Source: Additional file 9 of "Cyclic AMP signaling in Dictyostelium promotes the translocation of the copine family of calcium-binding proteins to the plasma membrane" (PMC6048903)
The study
Copines are calcium-dependent phospholipid-binding proteins with two C2 domains and an A domain. The authors express five Dictyostelium copines (CpnA, B, C, E, F) tagged with GFP at either end and study where they are in the cell and how they bind membranes.

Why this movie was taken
It is one of a series, one per tagged copine plus a GFP-only control, testing the response to cAMP, a natural signal that raises intracellular calcium. Live NC4A2 (wild-type axenic) cells expressing CpnE with GFP at its C-terminus (green) were starved for 1 h, pulsed with 50 nM cAMP every 6 min for 5 h, then plated in buffer with 2 mM caffeine (blocks the cells' own cAMP synthesis) and 2 mM calcium chloride. They were stimulated globally with 5 µM cAMP. Single panel, laser scanning confocal, 60× oil objective, one image every 3 s, 22 frames (about 1 min). No clock or scale bar in the frames; whether the first frame precedes stimulation is not stated.

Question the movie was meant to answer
Does the distribution of CpnE-GFP within the cell change after cAMP is added, and if so where, when and for how long?

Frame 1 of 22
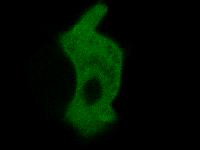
This starved Dictyostelium cell has been primed by cAMP pulses to respond to the chemoattractant, and it holds CpnE-GFP in its cytosol, the state from which any recruitment to membrane would start. In developed cells, other work shows that cAMP binds the receptor cAR1 and, through G proteins, triggers calcium entry across the plasma membrane linked to internal stores, with cytosolic calcium peaking about 12 s after uniform cAMP and returning toward baseline within about 50 s (PMC13696953). Calcium bound by a copine's paired C2 domains should let them dock on acidic phospholipids, while the A domain may bring partner proteins. Caffeine silences the cell's own cAMP relay, so the added 5 µM dose should dominate, and external calcium is available to enter.

At present CpnE-GFP fills the cell body and blunt protrusions fairly evenly, with no continuous rim brighter than the cytoplasm, so little of it appears stably membrane-bound. The single large oval that excludes it is probably the nucleus: even a protein of about 60 kDa should not slip passively through Dictyostelium nuclear pores (PMC10216430), and a copine joined to GFP is larger. A fluid-filled vacuole is the alternative, as nothing marks the envelope. Its border carries no clear CpnE-GFP. The fainter dim patch nearby is probably crowded organelles or vesicles. The extended projections suggest an actively shaped cortex rather than the rounded cringe that often follows uniform cAMP, but this frame alone cannot establish whether cAMP has arrived.

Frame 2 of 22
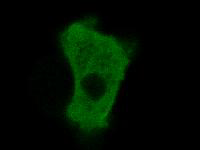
The cell has pulled in or lifted away its long pseudopod and become more compact, while CpnE-GFP remains cytosolic. Only a dim haze remains where the projection stood, and another faint extension lies beyond the adjacent shoulder, so parts of the cell are probably out of the focal plane. Losing most of so long a pseudopod by myosin-driven retraction alone would be fast for one 3 s interval, so lifting or a focus shift probably contributes. This could be the start of a cAMP cringe, but ordinary pseudopod turnover or a disturbance from adding the stimulus would look similar.

CpnE-GFP has not formed a continuous rim at the plasma membrane or around the probable nucleus, so there is no sign yet of calcium-driven docking. The nucleus looks rounder and wider, its profile about 15% larger, which fits a different optical section through it better than real growth in 3 s.

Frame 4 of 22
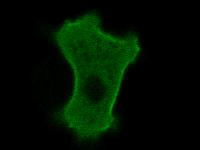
CpnE-GFP is now moving from the cytosol to the plasma membrane, as expected if cAMP has arrived and cytosolic calcium is rising. One frame earlier the cell edge was barely brighter than the interior; within about 3 s a thin line of CpnE-GFP marks both flanks, the concave edge between the two protrusions and part of the opposite end, while the cytoplasm dims. That paired gain and loss favours recruitment of existing protein, probably by C2 domains docking on acidic lipids of the inner leaflet, and diffusion over a few micrometres is fast enough to supply it. In other work CpnE binds phosphatidylserine and phosphatidylinositol 4-phosphate strongly when calcium is present (PMC12887596). A focus change could sharpen the edge too, so persistence of the rim matters.

The rim is patchy, weaker over the hazy protrusions, where sloping membrane may blur it. The probable nucleus gains no rim, so binding looks selective for the plasma membrane so far. The cell has spread its corner protrusion outward again, which weakens my earlier suggestion of a starting cringe.

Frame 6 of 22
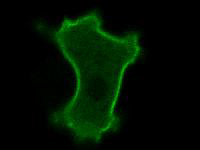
The cell has now moved much of its CpnE-GFP from cytosol to plasma membrane, in a steady climb over about 6 s rather than a single jump. The rim brightens at each step while the cytoplasm dims across the whole cell body, and it now follows both flanks, the bay between the protrusions and their ruffled edges. Persistence and continued cytosolic loss make a focus change an unlikely main cause. The ramp probably tracks rising calcium, with C2 domains staying docked while it is high, though calcium itself is not imaged here.

Recruitment nearly all round fits uniform cAMP and argues against a front-only signal. The protrusion edges have filled in, so their earlier weakness was probably partly incomplete binding; the end nearest the probable nucleus remains diffuse, perhaps where membrane slopes. The nucleus still acquires no rim, and stands out less mainly because the surrounding cytosol is depleted. One flank draws slightly inward, but the cell does not round up, so there is no clear cringe.

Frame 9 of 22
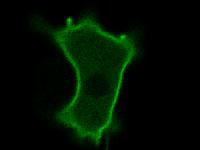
The cell is holding CpnE-GFP at its plasma membrane, and recruitment has levelled off by about 15 s after the rim first appeared. The flanks are about as bright as before while the cytosol dims only slightly further, as expected if binding is near balance with calcium still high. The end nearest the probable nucleus, diffuse earlier, now has a defined though ragged rim, so it was probably only late or poorly in focus. The nucleus still gains none.

Meanwhile the cell draws in its broad protrusions: the ruffled edge pulls back and the corner protrusion shortens and blunts over successive frames. This could be a mild cringe, which I had discounted, though the waist hardly changes and ordinary pseudopod turnover remains possible. Labelled threads flicker into view around the edge for a frame at a time, and a stalked knob grows from the ruffled edge; these are probably filopodia or retraction fibres, and in other work GFP-CpnE labels retraction fibres and the vesicles on them (PMC12887596). Being mostly membrane with little cytosol, they support membrane binding; the knob's brightness need not mean preferential binding there.

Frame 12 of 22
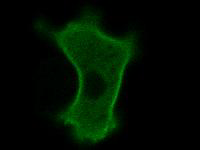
The cell has begun releasing CpnE-GFP from its plasma membrane back into the cytosol, so the response is transient: the rim stayed near its maximum for only about 6 s. It now dims gradually over these 9 s, including along the sharply focused flanks, while the cytoplasm brightens by about a third from one end to the other. Bleaching would not refill the cytosol, and defocus, though it may blur the broad ends, does not readily explain loss along the flanks. Probably calcium is falling as pumps return it to stores or expel it and entry slows, letting C2 domains unbind. Calcium need not be the only control, since some other copines reach the membrane well after the cAMP-induced calcium rise (PMC6679068). Much of the rim remains, so release is partial.

The probable nucleus stands out again because CpnE-GFP is refilling the cytosol around it; its border still gains no label. The stalked knob shortens and disappears, while the bay deepens and its neighbouring corner pulls in. The opposite end becomes a rounded lobe, so local remodelling fits better than a whole-cell cringe.

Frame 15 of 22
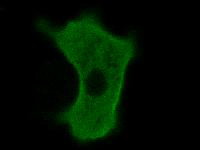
The cell has now returned most of its CpnE-GFP to the cytosol, about 33 s after the rim first appeared. Release proceeds steadily over these 9 s: the rim thins along both flanks as the cytoplasm brightens throughout the cell body, leaving a faint line mainly along the straighter flank. At the first of these steps the whole cell and its blurred surroundings brighten by a tenth or more, and a thin process with a swollen tip comes into sharper view, so a small change of section probably inflates that step; the relative loss of rim against cytosol continues regardless. The fall looks slower than the initial rise, which could reflect gradual calcium clearance, with C2 domains unbinding as it drops. Since a 5 µM dose is unlikely to be degraded so quickly, the cell has probably adapted to cAMP rather than lost the stimulus.

The probable nucleus remains unlabelled and keeps its size. Fainter dim patches reappear, probably organelles excluding the restored cytosolic pool. The bay partly fills in and the nucleus-side end smooths into a rounded lobe, so local cortical remodelling continues as CpnE-GFP leaves the membrane.

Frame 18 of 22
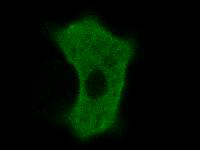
The cell has almost completed the release of CpnE-GFP, returning it to a mainly cytosolic distribution about 42 s after the rim first appeared. The remaining line along the straighter flank thins and is barely distinct from the cytoplasm, which itself hardly brightens further, as expected if only a small bound pool was left to release. Some softening of the edge may be defocus. A near-complete return suggests reversible docking that ends as calcium falls, rather than lasting attachment. A brighter patch at the edge of the nucleus-side lobe could be residual binding or thicker cytoplasm.

The probable nucleus changes outline slightly but gains no labelled border, and its size varies no more than it has between earlier frames, so it need not have swollen; being nudged by the cytoplasm around it or a shifted section would be enough. The thin process at the opposite end fades, probably retracting or leaving focus, and the nucleus-side lobe tapers, so modest remodelling outlasts most of the CpnE-GFP response.

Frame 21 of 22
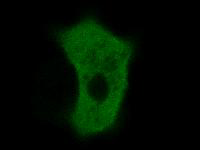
The cell has settled back to a cytosolic CpnE-GFP distribution about 51 s after the rim first appeared, completing the visible cycle of recruitment and release. The last trace along the straighter flank merges with the cytoplasm, and the brighter patch at the nucleus-side lobe evens out, so it was probably residual binding or locally thicker cytoplasm rather than a stable binding site. The cytosol hardly brightens further, suggesting the releasable pool is nearly exhausted. CpnE-GFP shows no second wave of recruitment, consistent with adaptation if cAMP remains present, though a minute is too short to rule out a later response.

Cell remodelling continues without CpnE-GFP at the edge: one corner of the broad end draws in, while the straighter flank bows outward and the waist widens slightly beside the probable nucleus. The nucleus shifts a little toward the narrower lobe, and its slightly smaller profile is within its usual frame-to-frame variation. Keeping its size for a minute without swelling or discharging fits a nucleus better than a contractile vacuole. Its border has stayed unlabelled throughout.

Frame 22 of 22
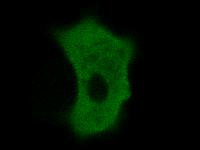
The cell starts a small new protrusion while CpnE-GFP stays cytosolic, about 54 s after the rim first appeared. Over 3 s the flank that had been bowing outward beside the probable nucleus pushes out a blunt bump filled with CpnE-GFP-rich cytoplasm but with no brighter rim, so copine recruitment does not accompany this cortical activity. It could be an early pseudopod. In other work the second, protrusion-linked phase of actin assembly comes about 20–25 s after uniform cAMP (PMC3795335), so this bump may be late for that phase and could equally be resumed ordinary pseudopod turnover or a small bleb; one frame cannot separate them. The corners of the broad end seem to reach outward again, but the whole cell and its haze brighten at the same step, so a section change may account for that.

The nucleus keeps its size and unlabelled border. Overall, this cell moved CpnE-GFP to the plasma membrane once, reaching its maximum about 9–15 s after the rim appeared, with the cytosol back near its starting level by about 40 s, consistent with calcium-dependent docking.

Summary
This starved, cAMP-primed Dictyostelium cell moved CpnE-GFP from cytosol to plasma membrane once and then released it. At 0–3 s CpnE-GFP was cytosolic. The edge began to brighten at 6 s, a clear thin rim stood at 9 s, and it strengthened as the cytosol dimmed to about half, reaching its maximum at 18–24 s around nearly the whole edge. By 33 s the rim was fading and the cytosol refilling; by 51 s only a faint line remained, and by 60–63 s CpnE-GFP was cytosolic again. The reciprocal changes indicate redistribution of existing protein. In other work, uniform cAMP raises cytosolic calcium to a peak at about 12 s, falling back within about 50 s (PMC13696953), which would let C2 domains dock on acidic inner-leaflet lipids; the reversal probably reflects calcium falling as the cell adapts. Calcium was not imaged, so this mechanism is inferred, and some other copines respond too late to follow the calcium rise directly (PMC6679068). The cell meanwhile retracted and reshaped protrusions without fully rounding up, and made a small bump at 63 s. The large dark oval, probably the nucleus, never gained a labelled border.

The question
Yes: CpnE-GFP moves from the cytosol to the plasma membrane and back. Frames 1–2 show the cytosolic start, frame 4 the first clear rim, frames 6–9 the rise and maximum, frames 12–18 the release, and frames 21–22 the restored cytosolic state. The rim is visible for about 40 s and is strongest about 9–15 s after it appears. The movie answers where and for how long clearly for this one cell, but when only partly: captions of the companion movies say images were taken after stimulation, but the delay before the first frame is not given. In those movies, a cell with the tag at the other end of CpnE forms a similar transient rim, while a GFP-only cell given cAMP forms none, so the copine part is needed. Attributing the change to cAMP itself still needs buffer-only addition and more cells.

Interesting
1. CpnE-GFP labels the plasma membrane but no internal membrane, even at peak. The large unlabelled oval is probably the nucleus: each of the other copine-fusion cells examined has a similar oval and the GFP-only cell does not, as expected if the fusion is too big for nuclear pores. In other work GFP-CpnA also marks vacuoles (PMC1327671). Internal membranes may lack suitable lipids, or calcium near them may be too low. I am fairly confident of the selectivity, less of the oval's identity and the cause, because a weak internal signal could be missed. Test with DNA and contractile vacuole markers, sensors for phosphatidylserine and phosphatidylinositol 4-phosphate, the lipids CpnE binds strongly (PMC12887596), and ionophore.

2. CpnE-GFP seems to bind faster than it leaves: the cytosol empties over about 11 s and refills over about 18 s (10–90%). This could reflect slow calcium clearance or slow unbinding, perhaps held by the A domain. Confidence is moderate, from one cell with some focus drift. Test with simultaneous calcium imaging, iplA-null cells and an A-domain deletion.

3. CpnE-GFP binds the quiet concave flanks as well as protrusions, and the late bump forms without a rim. Recruitment may therefore be separable from local actin activity. Confidence is low for the bump, which is seen clearly in a single frame. Test by co-expressing LimE-RFP, treating with latrunculin, and imaging longer.

